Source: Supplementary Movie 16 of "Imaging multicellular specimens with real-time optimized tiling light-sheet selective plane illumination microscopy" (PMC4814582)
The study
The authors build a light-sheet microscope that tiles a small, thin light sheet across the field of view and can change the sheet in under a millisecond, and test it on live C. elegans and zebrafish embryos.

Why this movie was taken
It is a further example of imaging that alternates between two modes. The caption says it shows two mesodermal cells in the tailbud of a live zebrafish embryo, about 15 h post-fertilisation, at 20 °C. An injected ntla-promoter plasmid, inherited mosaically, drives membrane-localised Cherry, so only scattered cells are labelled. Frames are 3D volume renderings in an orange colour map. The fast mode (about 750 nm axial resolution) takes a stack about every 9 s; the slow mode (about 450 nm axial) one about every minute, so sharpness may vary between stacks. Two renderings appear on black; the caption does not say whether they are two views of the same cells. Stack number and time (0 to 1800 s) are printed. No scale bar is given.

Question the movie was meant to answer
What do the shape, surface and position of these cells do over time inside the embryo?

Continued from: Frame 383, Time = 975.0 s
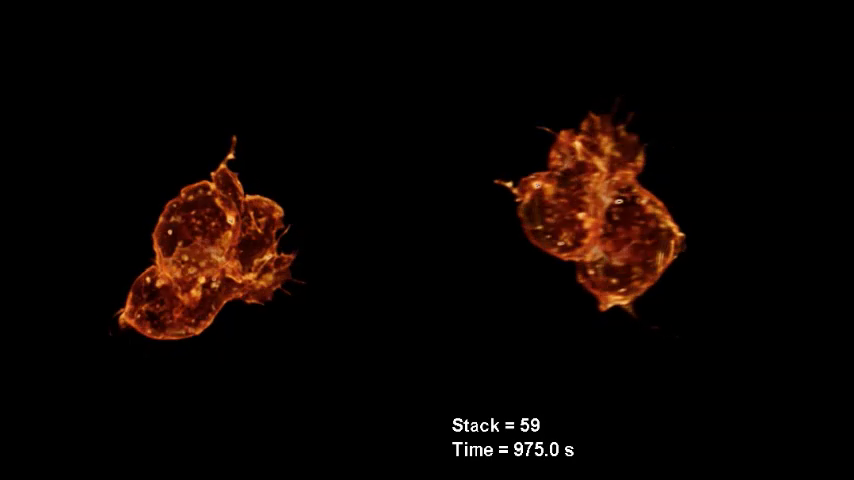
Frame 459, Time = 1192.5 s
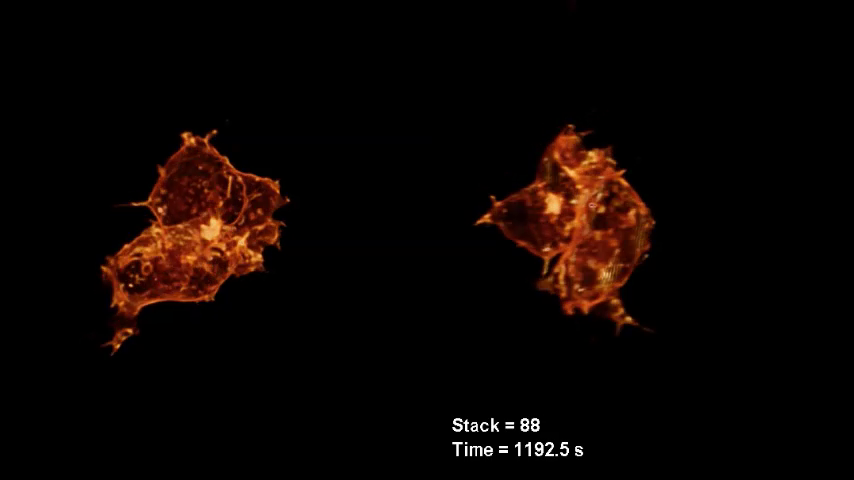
The two cells leave their rounded state and begin extending again. The arm-bearing cell absorbs its last slender fold into the dome by 1020 s, and its tip thread shortens to a stub. The dome then grows angular, with a small tuft at its apex and thin side spikes that come and go from 1050 s, as expected of renewed filopodial probing.

The other cell changes most. Its blunt far end sends out a thin process that is visible by 1072.5 s, longest at about 1087.5 s and largely gone by 1117.5 s. A faint one follows at about 1140 s, thickens by 1162.5 s, and by 1192.5 s is a bright-tipped arm in both renderings, pointing away from its partner. A failed probe followed by a sturdier one suits actin-driven protrusion, perhaps stabilised by grip on unlabelled neighbours. Ring-like spots inside suggest large endosomes or macropinosomes. Contact persists, with a compact membrane-bright patch nearby by 1192.5 s, probably folded or gathered membrane.

Correction: renewed protrusion argues against mitotic rounding, and a sharp border beside the dome leaves the spiky lobe's ownership uncertain.

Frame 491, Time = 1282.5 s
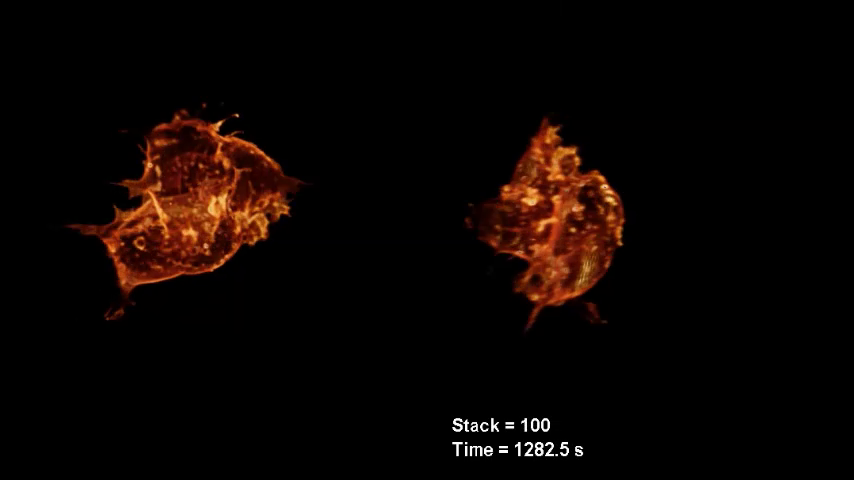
The cells keep probing, but neither commits to one protrusion. The lower cell's new arm draws out into a long thread by 1237.5 s, then pulls back to a faint stub by 1282.5 s. Meanwhile a spike at another corner of the same end grows into a tapering process, so one site withdraws as a neighbouring one advances. This suits local actin sites competing for material or grip, though neither was imaged.

The partner's dome opens a concave, filopodia-edged rim at its apex by 1260 s, which looks more filled in by 1282.5 s. It could be a ruffle or macropinocytic cup; since this tip also dims in the other rendering, it may instead be partly cut off by the edge of the imaged volume. Large ring-like vesicles in the lower cell last across several stacks, favouring macropinosomes or large endosomes over passing ruffles. The contact and its bright patch persist.

Correction: the thick arm was not durably stabilised.

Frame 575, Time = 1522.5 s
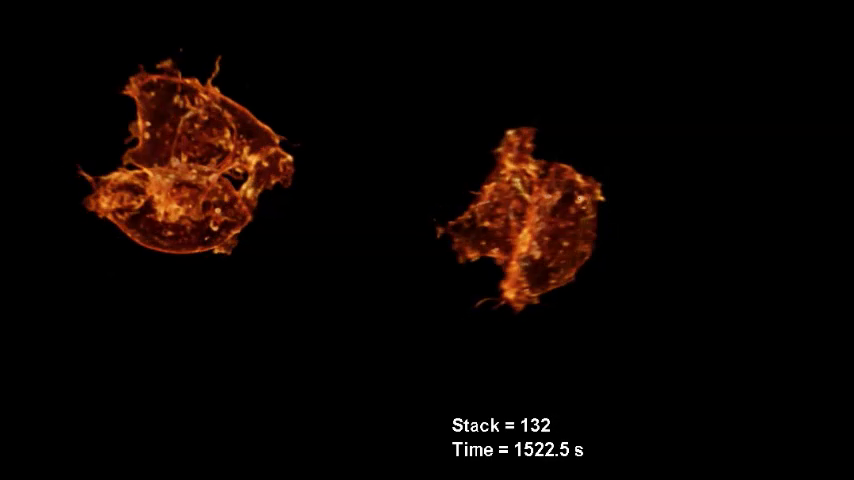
The pair draws in its long lower processes and extends at the opposite end, while its contact is remodelled. The lower cell's side thread is long at 1312.5–1335 s and gone by about 1372.5 s. Its corner process is a stub at 1395 s, re-extends with a bright tip at 1410–1425 s, and has gone by about 1455 s, leaving a smoothly curved margin, as cortical tension would produce once anchorage is lost. A new thread springs from the side of this cell at 1485–1500 s, so it has not stopped probing. The upper cell's dome becomes a taller, squared lobe, with single filopodia appearing at about 1365 and 1485 s; the later one looks bent by 1522.5 s.

Beside the spiky lobe, a small opening appears by about 1447.5 s and persists with strands at its edges. The cells are probably peeling apart locally there, although a gap within a ruffled lobe would look similar. Elsewhere the membrane-bright contact holds. The pair keeps shifting as one toward the extending end, in the direction it has followed since well before this extension began, so tissue movement or embryo drift explains it at least as well as migration.

Correction: the upper apex is now clearly outlined, so its earlier cup was transient, or the tip has moved back into the imaged volume.

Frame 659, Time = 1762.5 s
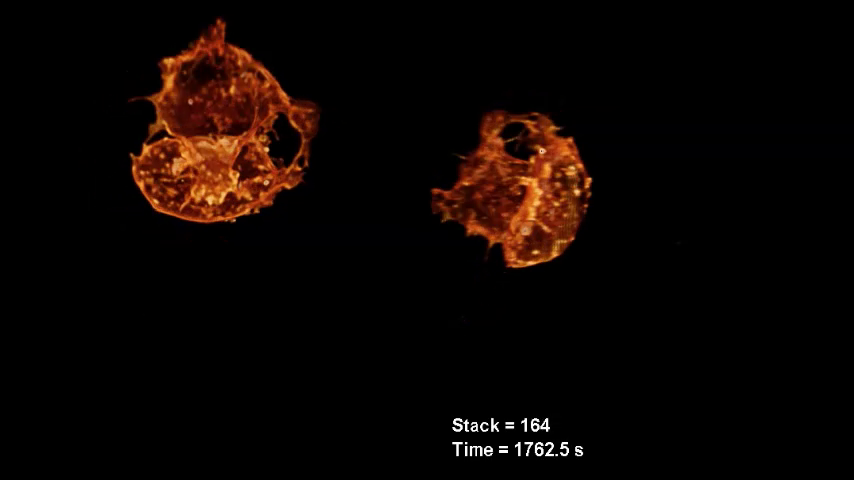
The two cells are separating at the edges of their contact while its centre holds. The opening beside the spiky lobe grows from a slit into a wide gap by 1762.5 s, stretching that lobe into a thin arch still attached at both ends. A smaller gap with bridging strands opens on the opposite side by about 1702.5 s as the upper cell narrows toward the junction. Probably cortical tension rounds each cell and peels the contact inward, leaving adhesive tethers. The gaps may hold unlabelled neighbours, matrix or fluid.

The lower cell extends a long corner process and keeps it until 1687.5 s, then loses most of it by 1717.5 s and shortens into a rounded body. Over the same stacks, about 1687.5–1710 s, both cells are displaced together sideways, then start to move back by 1755 s. Two cells carried one way and back suggest that the embryo moved; this may have pulled the process free, or an anchor may have let go. Brief filopodia appear on the lower cell's free margin from about 1545 s and are gone by 1702.5 s. Its partner builds a pointed, tufted apex facing away from the contact.

Correction: the opening shows in both renderings from about 1550 s, so it is a true gap rather than surface ruffling.

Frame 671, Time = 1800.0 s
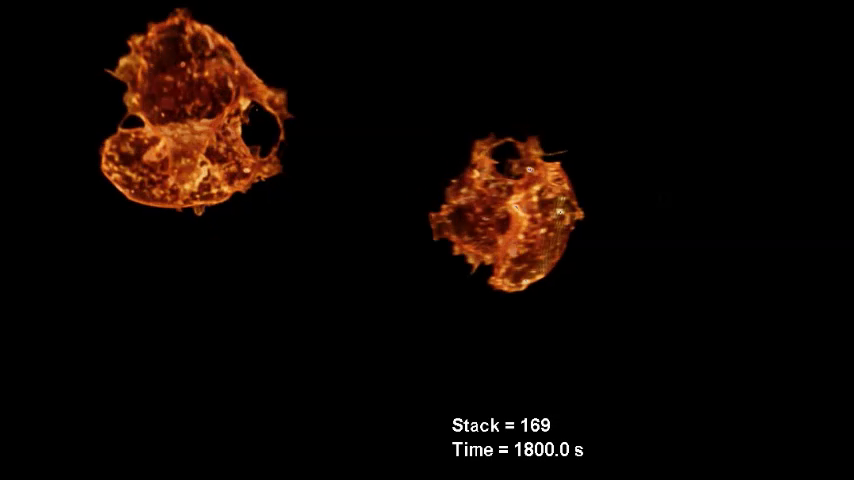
The cells are trading one protrusion for another while the peeled contact stays tethered. Over these 37.5 s the upper cell's tall apical tuft shortens to a blunt, ragged tip by about 1792.5 s. Retraction would explain it, but in one rendering the tip stays in place and looks squared while the body shifts toward it, so the edge of the imaged volume may cut it off. A side process persists, but its base broadens into a small fan, probably as actin is built up there. The lower cell pushes a small bud from its smooth free margin at about 1785 s, which enlarges by 1792.5 s and persists. It is visible in both renderings, so it is real, and its rounded form suits an early bleb, though a stubby actin protrusion is possible.

The large gap barely widens. Its inner edge loses loose strands and becomes smooth, while the outer bridge draws into a clean, thin arc, as a tether under tension would. The central contact and its membrane-bright patch hold, so separation remains incomplete when recording ends. The pair continues to swing back from its recent sideways displacement, both cells together. Over the half hour the cells remodelled their surfaces constantly but moved as one, so no independent travel by either is shown.

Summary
Mesodermal progenitors in the zebrafish tailbud remodel their surfaces continually while pressing against and gripping neighbours, most of them unlabelled here. Membrane Cherry shows, very probably, two touching cells from two viewpoints: a full turn of the view at 600 s reveals the same anatomy in both. From 0 to 525 s they are elongated and lobed; an arm thins to a thread and rounded bulges appear. At 600 s they have a finger-tipped arm with thin-walled bulges at its base. By 607.5 s a large, smooth bulge replaces most of the arm; it halves in width by about 652.5 s, partly refills, and is absorbed by about 1020 s, as a bleb recaptured by contractile cortex would be. Both cells are compact at 975 s. From about 1050 s they extend again, with processes that grow and retract within tens of seconds to a few minutes. From about 1447 s their contact peels open at its edges, leaving tethers, while its centre holds to 1800 s. Actin, myosin and adhesion molecules were not imaged, so these mechanisms are inferred.

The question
The movie answers this partly. Shape and surface are clear: the cells go from elongated (0 s) to arm-and-bulge (600 s), compact (975 s), then broad and partly separated (1800 s), with filopodium-like processes and bleb-like bulges coming and going throughout. The stacks from 607.5 to 1020 s show bulge resorption best, and those from 1447.5 to 1800 s show contact opening. Position changes too, and the cause is the open part. From about 225 s the pair shifts steadily in one main direction at a nearly constant rate, by more than its own height. Their apparent sizes change smoothly in opposite senses in the two renderings, as movement in depth would produce, not growth. The shift hardly alters as the cells round up or probe, and at about 1690–1800 s both are carried sideways together and then back. That favours movement of the tissue or embryo over crawling by these cells, but without unlabelled neighbours or a fixed landmark it is not proof.

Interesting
First, one cell carries finger-like processes and smooth bulges in separate regions, and its large bulge shrinks, partly refills within seconds to a minute, then takes until about 1020 s to go. Elsewhere a bleb usually expands in 10–30 s and retracts in one to two minutes (PMC4632591), so this is slow for one bleb and may be repeated blebbing at one weak site. In zebrafish gastrula mesendoderm, weaker membrane-to-cortex attachment raises the share of blebs (PMC2994655). I am fairly confident of the shapes, less so of blebbing. Test: image F-actin and myosin II with the membrane, and inhibit myosin; true blebs should start actin-poor and become rarer.

Second, the contact peels from its edges while its centre and bright patch persist. Adhesion may be concentrated there, with tethers under tension. The gap is well supported, appearing in both renderings from about 1550 s; its cause is not. It need not hold a cell, since fluid-filled spaces between cells occur in this posterior mesoderm (PMC9812792). Test: image tagged cadherin, cut a tether by laser for recoil, and label all membranes and the extracellular fluid.

Third, large ring-like vesicles last across several stacks in a cell whose surface is constantly remodelled. They could be macropinosomes recycling membrane. Confidence is low to moderate. Test: add extracellular fluorescent dextran and Rab5 or Rab7 markers.

